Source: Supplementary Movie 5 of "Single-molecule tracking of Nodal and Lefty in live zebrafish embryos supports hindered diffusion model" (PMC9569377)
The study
The authors use reflected light-sheet microscopy to follow single molecules of the secreted signalling proteins Nodal (Cyclops, Squint) and Lefty (Lefty1, Lefty2) in live early zebrafish embryos (128-cell to sphere stage), and ask how they move between cells.

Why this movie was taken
It is the Lefty2 example in a set of matching movies, one per protein. Embryos were injected with a very small amount of Lefty2-HaloTag mRNA and labelled with the dye JF549, so bright spots are fluorescent molecules. Left: single-molecule images; the cyan circles appear to mark detected molecules. Right: a map that adds up detections over the movie in small pixel bins (Viridis colours, brighter meaning more detections). Outlines, drawn from a membrane-GFP signal not shown here, mark two kinds of extracellular region: blue, interfaces where two cells touch; red, cavities where more than two cells meet. Areas outside the outlines were not assigned to either class. 11.7 ms per frame, about 11.7 s in total, clock printed. Scale bar 5 µm.

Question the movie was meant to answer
Where are Lefty2 molecules detected over time, and how do they move in the different regions?

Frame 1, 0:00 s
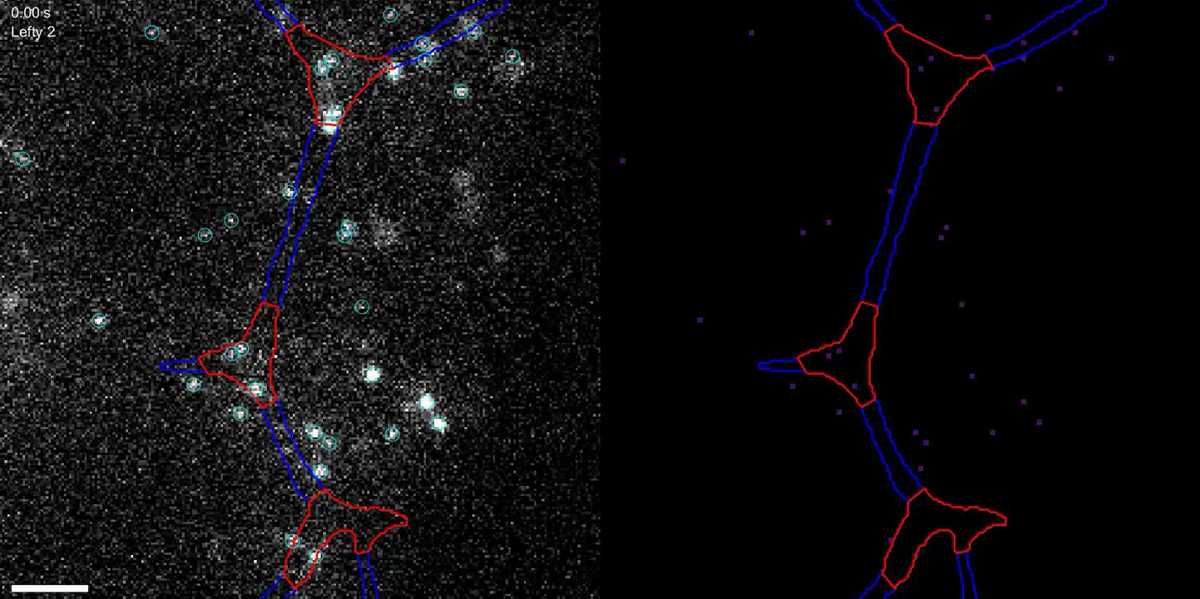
The blastoderm of an early zebrafish embryo is a loose pile of large, rounded cells. They touch along narrow interfaces and leave fluid-filled cavities where several cells meet. Into this shared space cells secrete Nodals, which induce mesendoderm, and Leftys, which inhibit them. In other work, Lefty binds Nodal and the co-receptor Oep, blocking receptor activation, and spreads farther than Nodal. A secreted Lefty2 molecule can diffuse freely in fluid or pause when it binds something on a cell surface or in the matrix, and the balance sets its range. This experiment asks whether that balance differs between interfaces and cavities.

At time zero Lefty2-HaloTag is sparse enough to be seen as separate spots. Some molecules lie within the three cavities, notably at the lower tip of the upper one, and a few lie on or beside the interfaces. Many others are outside both classes, over cell bodies. Several very bright spots there, beside the middle cavity, probably hold several Lefty2 molecules, perhaps in secretory or endocytic vesicles. Fainter, blurred signals may be molecules out of focus or moving during the exposure. With only isolated single detections on the map, neither preferred location nor mobility can yet be judged.

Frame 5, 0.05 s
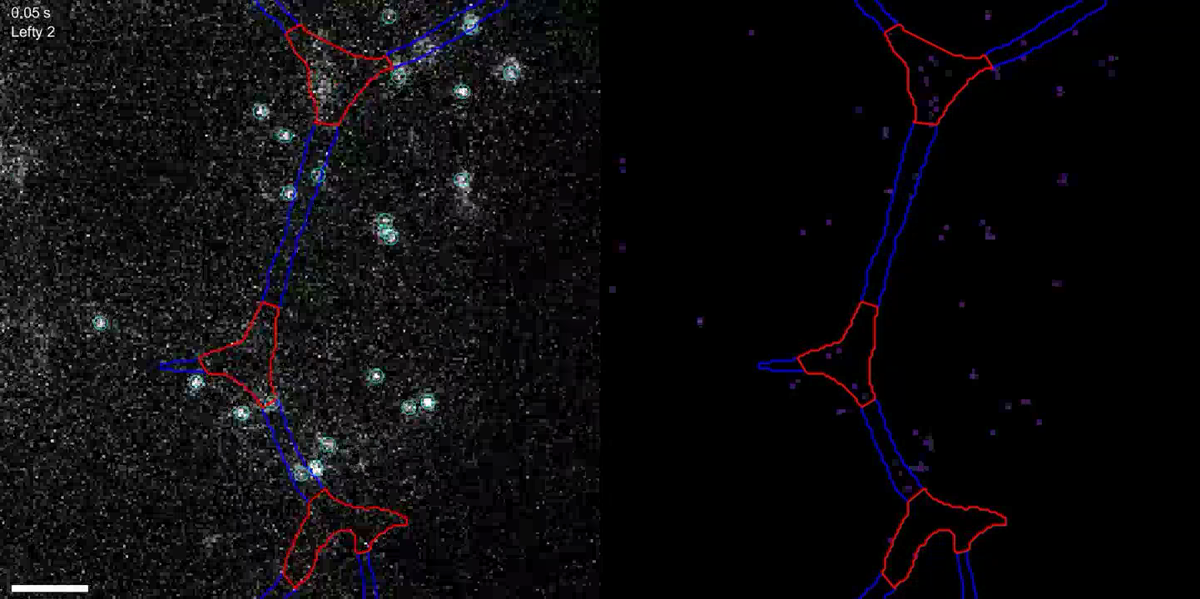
Lefty2 already shows two behaviours: some molecules hold still while others are lost from view within about 50 ms. A spot on the edge of the long interface, two just outside the middle cavity and one over the left-hand cell barely shift, so they are probably bound to membrane, matrix or something inside cells. In the cavities, the initial detections in the lower one are gone and those inside the middle one have nearly all been lost. The bright signal at the upper cavity's lower tip has given way to haze. Free Lefty2 could do this, since a protein this size in fluid can move about a micrometre per exposure, blurring or leaving focus, though bleaching could also remove spots.

One very bright spot beside the middle cavity has vanished and its two neighbours have dimmed, which weakens my suggestion of vesicles packed with Lefty2, unless they left focus. The map's detections remain too sparse to compare interfaces with cavities.

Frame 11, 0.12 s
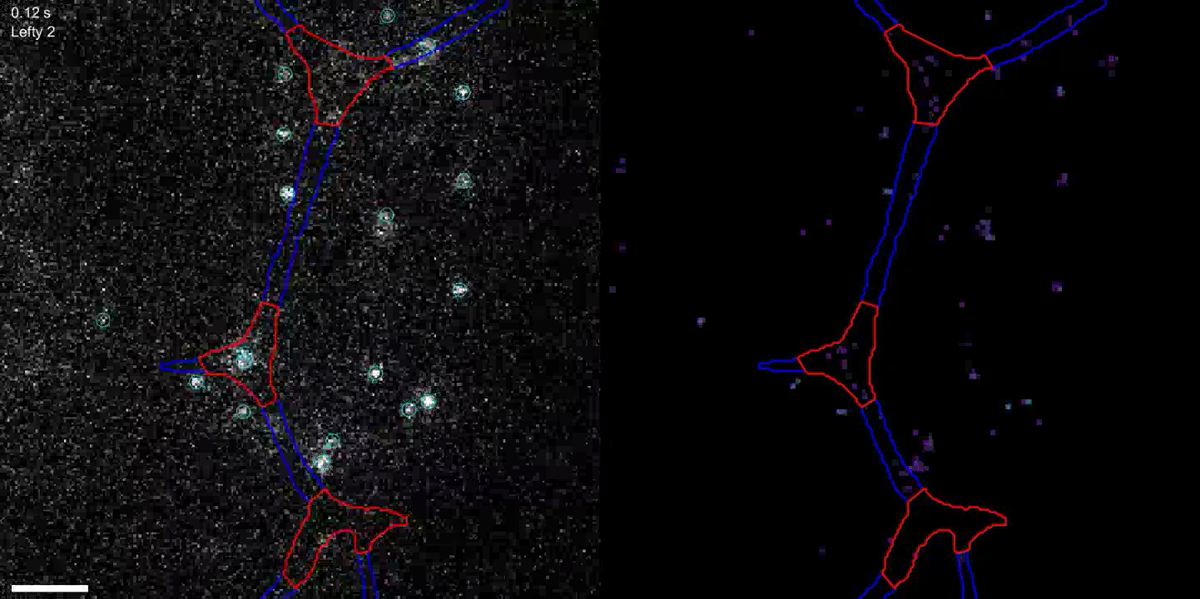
Lefty2's two behaviours are now clearer: bound molecules have held their places for another 70 ms, while those in the cavities change from moment to moment. The molecule on the edge of the long interface, the two beside the middle cavity and three over the cell to its right have barely moved. Farther right over that cell, a spot seen at 0.02 s and missing at 0.05 s is back from 0.07 s and has stayed put, as one bound Lefty2 with a blinking dye would, though a new molecule binding the same site would look alike. The spot over the left-hand cell also disappeared and returned in place, so some losses are probably blinking or brief defocus.

In the upper cavity, Lefty2 was detected at 0.09 s but not now. In the middle one, shifting haze has given way to a bright, broad signal, which fits fast diffusion through fluid. Map bins are brightening mainly at the stationary spots, where one molecule can be counted repeatedly, so brightness does not yet mean more Lefty2.

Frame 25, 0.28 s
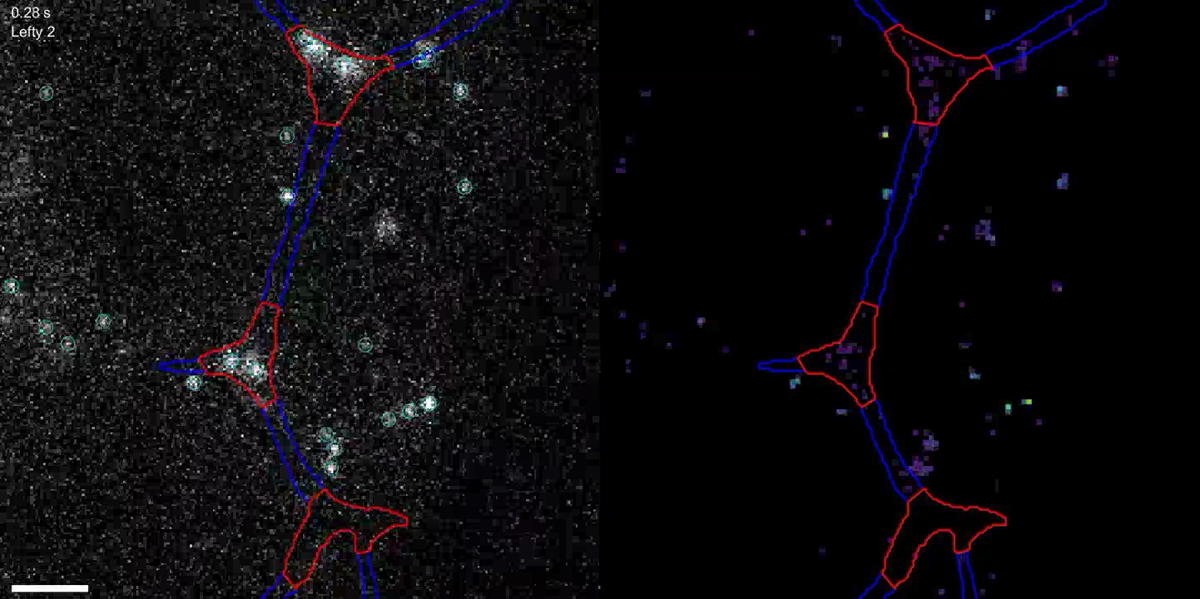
Lefty2 keeps roaming within the fluid-filled cavities while a bound set turns over slowly. In the upper cavity, Lefty2 is near the lower tip at 0.14 s, higher up by 0.19 s, and forms two broad, bright signals near the top at 0.28 s. The middle cavity likewise fades and refills. Shifts this fast fit free diffusion, but separate molecules passing through focus would look similar.

Lefty2 also enters the long interface from that cavity. After the signal at the mouth at 0.14 s, it is seen about 1.3 µm inside at 0.16 s and 3.4 µm inside at 0.19 s, then again 1.6 µm inside at 0.23 s. One molecule slipping between the cells at a micrometre or more per 23 ms would do this, though I can't prove the link.

The molecule on that interface's edge still holds. One of the two beside the middle cavity was lost by 0.14 s, and a stationary one over the right-hand cell by 0.26 s, through unbinding, defocus or bleaching. Beside the lower interface, Lefty2 shifts within a patch about 2 µm wide, suggesting confinement rather than firm binding. The map's brightest bins still mark repeatedly counted stationary molecules, while the cavities fill with scattered, dim ones.

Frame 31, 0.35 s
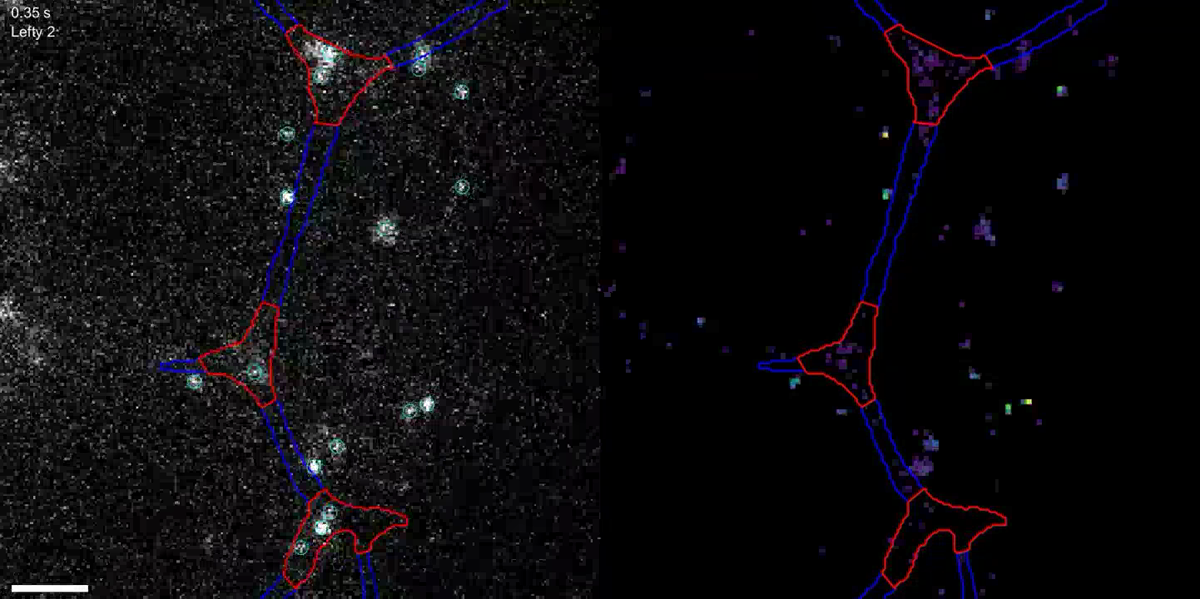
Lefty2 beside the lower interface is mobile but kept within a small area. One bright molecule there moves about 1.2 µm over 70 ms onto the interface's edge, where it had already been at 0.14-0.19 s before moving off, while its dimmer neighbour stays nearly in place. This coming and going supports my confinement reading for that molecule. Steps of about 0.4 µm per 23 ms are far shorter than free diffusion in fluid would give, so it is probably slowed by repeated contact with membrane or matrix, or by a small compartment, although I can't tell whether it is extracellular.

In the cavities, Lefty2 turns over faster. The middle one nearly empties by 0.30 s, then shows one molecule at 0.33 s as another appears briefly at the mouth of the lower interface. The lower cavity, empty at 0.28 s, now holds three. The upper one stays occupied but its pattern keeps changing, as expected for free Lefty2 crossing focus.

Bound molecules persist along the long interface, beside the middle cavity and over the right-hand cell. Those over the left-hand cell are lost by 0.33 s, through defocus, blinking or bleaching.

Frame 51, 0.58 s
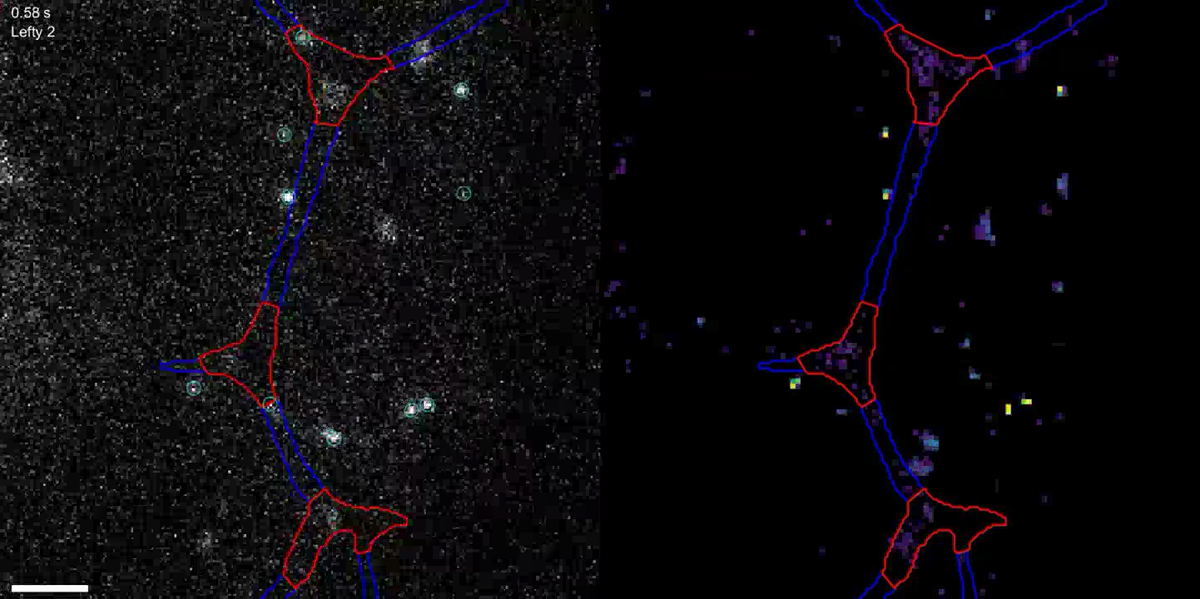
Lefty2 now shows an intermediate behaviour between free roaming and firm binding. The bright molecule beside the lower interface hovers near the edge until 0.44 s, making short excursions, and is lost by 0.47 s. Signal in the patch falls by at least that molecule's share, while its neighbour, about 2 µm away, stays, so the two probably did not simply merge; it bleached, left focus or was released. It had wandered for 0.4 s within little more than 1 µm, as a molecule slowed but not anchored by membrane or matrix would.

In the cavities Lefty2 still turns over within tens of milliseconds. The middle one fills at 0.37 s, is nearly empty by 0.42 s, then refills weakly and empties again, as fast diffusion through the focal plane would do.

Meanwhile the molecules beside the long interface and the pair over the right-hand cell have barely moved for another 230 ms, so their map bins are now the brightest. The interior of the long interface gains almost no detections, but it is narrow, so this does not yet show that Lefty2 avoids it.

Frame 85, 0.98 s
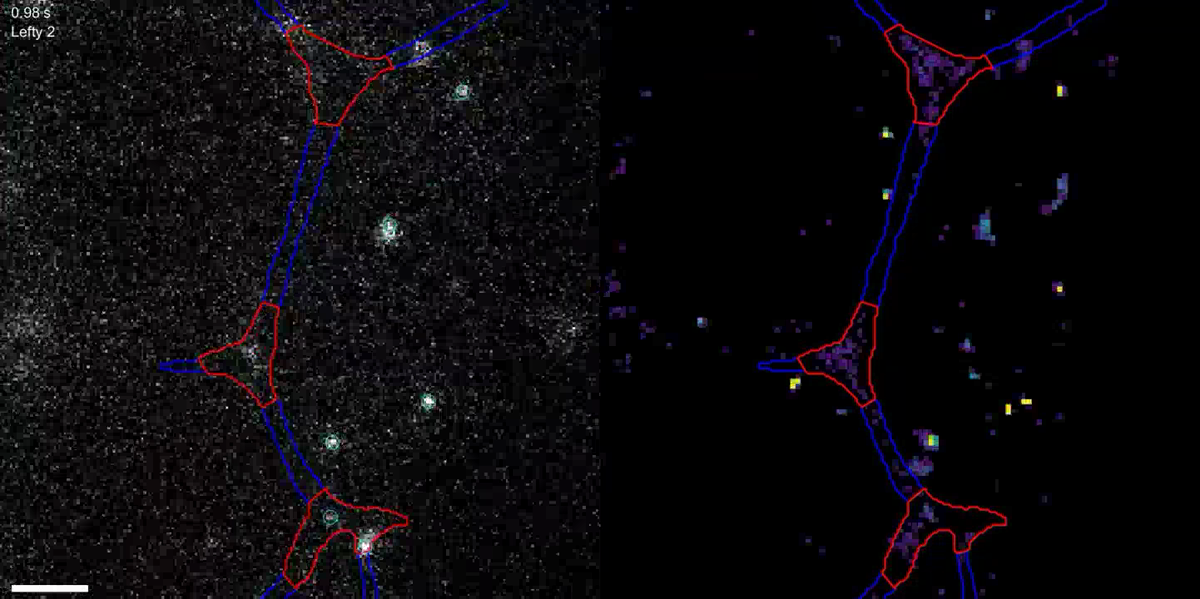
The bound pool of Lefty2 is turning over within a few hundred milliseconds, while the cavities keep exchanging molecules. The bright molecule on the long interface's edge is lost by 0.66 s, one of the pair over the right-hand cell by 0.80 s, the one left of the middle cavity by 0.91 s and the other beside the long interface by 0.98 s. Each held its place until lost, as expected for single bound molecules that unbind or bleach. Their map bins stay bright, recording past dwelling. Lefty2 also returns at about 0.7 s to the far-right site over the right-hand cell and blinks in place.

The molecule beside the lower interface has now held nearly still for 400 ms, so it looks bound. Over the right-hand cell, a broad signal changes three- to fourfold within 23 ms without moving. That is too abrupt for a vesicle drifting through focus and better fits one or a few held molecules, out of focus, whose dyes blink.

Lefty2 reaches the upper cavity's lower tip at 0.66 s, yet it is not seen deeper in the long interface below. In the lower cavity, a bright molecule runs along the right arm from 0.94 s to the mouth of the interface leaving it at 0.98 s. Cavity detections spread widely but remain dim on the map, fitting fast diffusion.

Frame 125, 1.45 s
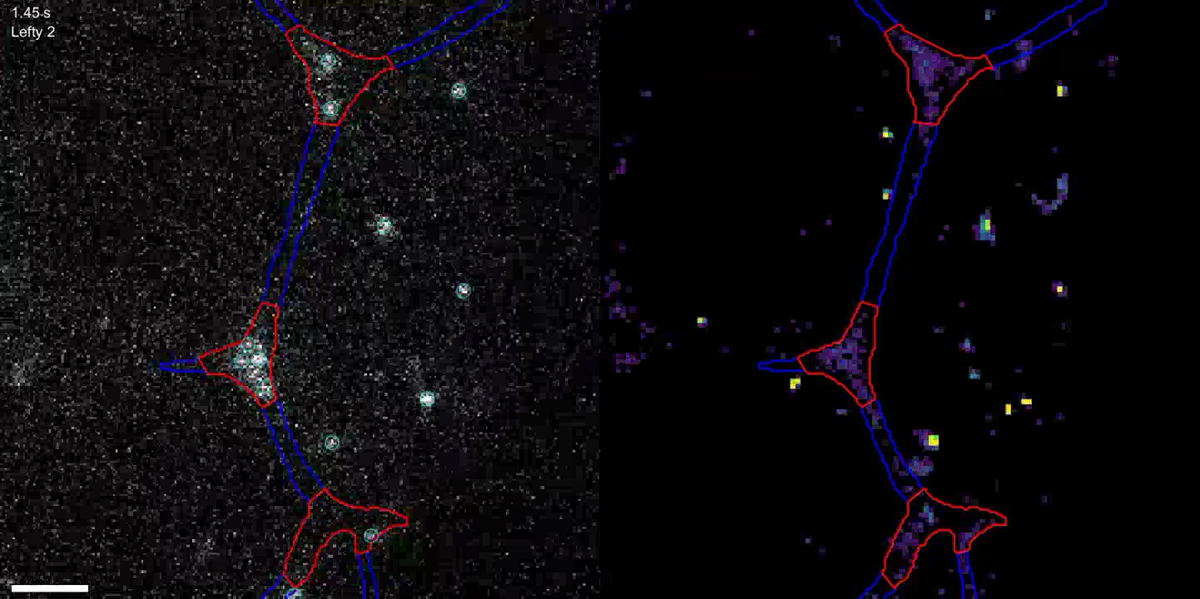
Lefty2 keeps flooding and draining the cavities, and now enters the interfaces leading out of them. The upper cavity, nearly empty at first, holds separate molecules by 1.22 s, a large elongated signal at 1.36 s and two spots at 1.45 s. The middle one nearly empties by 1.31 s, then fills with several detections. Fast diffusion through focus, probably by several molecules, explains this better than binding. At 1.01 s an elongated signal lies 1-2 µm inside the interface leaving the lower cavity's right arm, just after the bright molecule reached its mouth, so that molecule probably slipped between the cells. In the lower interface, Lefty2 is seen from about 0.7 µm to 1.8 µm inside its upper mouth between 1.12 and 1.19 s.

Over the right-hand cell, a molecule takes small steps, extending a curved trail of adjacent map bins, which suggests slowed diffusion, perhaps on membrane or inside the cell. The three most persistent molecules, two over that cell and one beside the lower interface, still hold.

The molecule beside the long interface that I counted as lost by 0.98 s reappears in place at 1.08 s, so some of that apparent turnover was probably blinking, defocus or rebinding.

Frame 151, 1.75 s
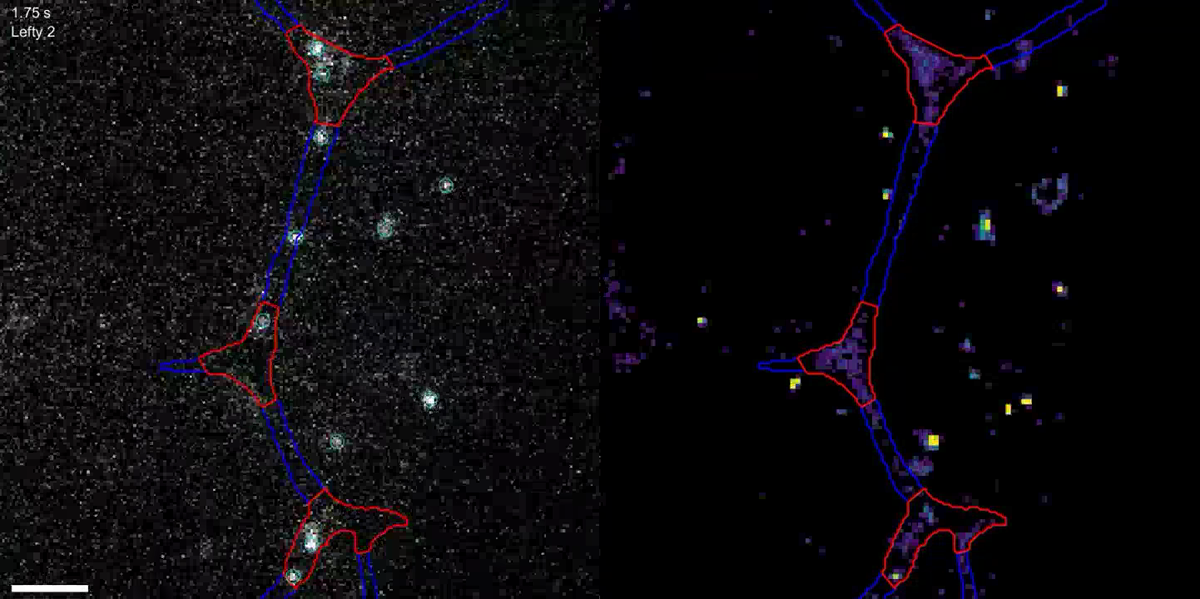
Lefty2 now clearly enters the long cell-cell interface, where it seems to linger more than in the cavities. A signal just inside the upper mouth at 1.50 s dims by 1.54 s. A faint one then appears midway along and stays within about half a micrometre until 1.71 s. By 1.75 s it lies about 1 µm farther along, as another molecule appears at the mouth. I can't link mouth to midpoint as one track, but a pause followed by a step suggests diffusion slowed by transient contact with the membranes or matrix.

Cavities can also hold bound Lefty2. A molecule at the lower cavity's far end stays put from 1.50 to 1.75 s, probably on a bordering cell surface, and brightens its map bin. Elsewhere the cavities still exchange molecules quickly, the middle one nearly emptying by 1.54 s.

High over the right-hand cell, a molecule held in place since the start is lost by 1.75 s, through release, bleaching or defocus. The stepping molecule's map trail there now nearly closes into a 2-µm loop, perhaps around a vesicle, though random steps could also trace this.

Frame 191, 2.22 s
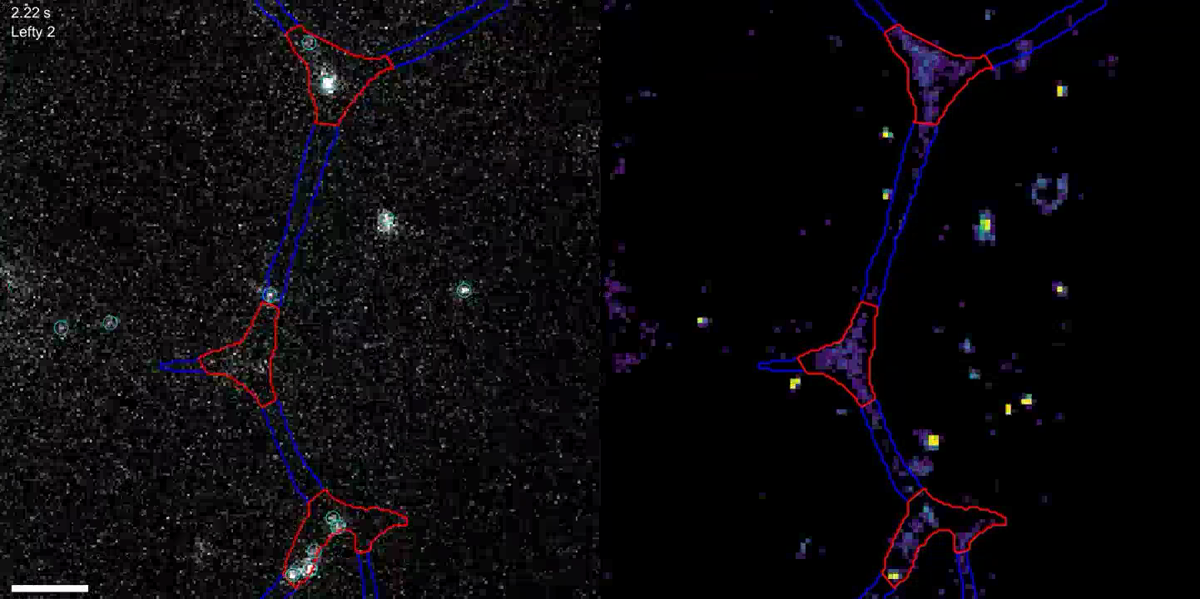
The bound Lefty2 pool is turning over outside the cavities. The molecule beside the lower interface is lost by 1.83 s, the stepping one over the right-hand cell by 1.99 s and its most persistent neighbour, after dimming, by 2.06 s. Other Lefty2 appears at sites already bright on the map: near one over the left-hand cell from 1.99 s, and on one far right over the other cell, on and off, from 1.90 s. Reappearance there could mean a dark dye recovering, defocus, or a new molecule binding the same site, so a loss still can't be read as unbinding.

The molecule at the lower cavity's far end, apart from one gap around 2.06-2.13 s, has held for about 0.7 s with shifts no larger than those of the other fixed molecules, supporting a bound fraction there. The upper cavity nearly empties by 1.99 s and refills by 2.15 s, as expected for free Lefty2.

The long interface is clear by 1.83 s, but faint detections follow 3.0 µm and 1.6 µm inside its upper mouth at 1.85 and 1.90 s, so short visits recur. Lefty2 also appears inside the lower interface at 2.06 s and within a micrometre of the long one's lower mouth at 2.13 and 2.22 s, perhaps entering from the middle cavity.

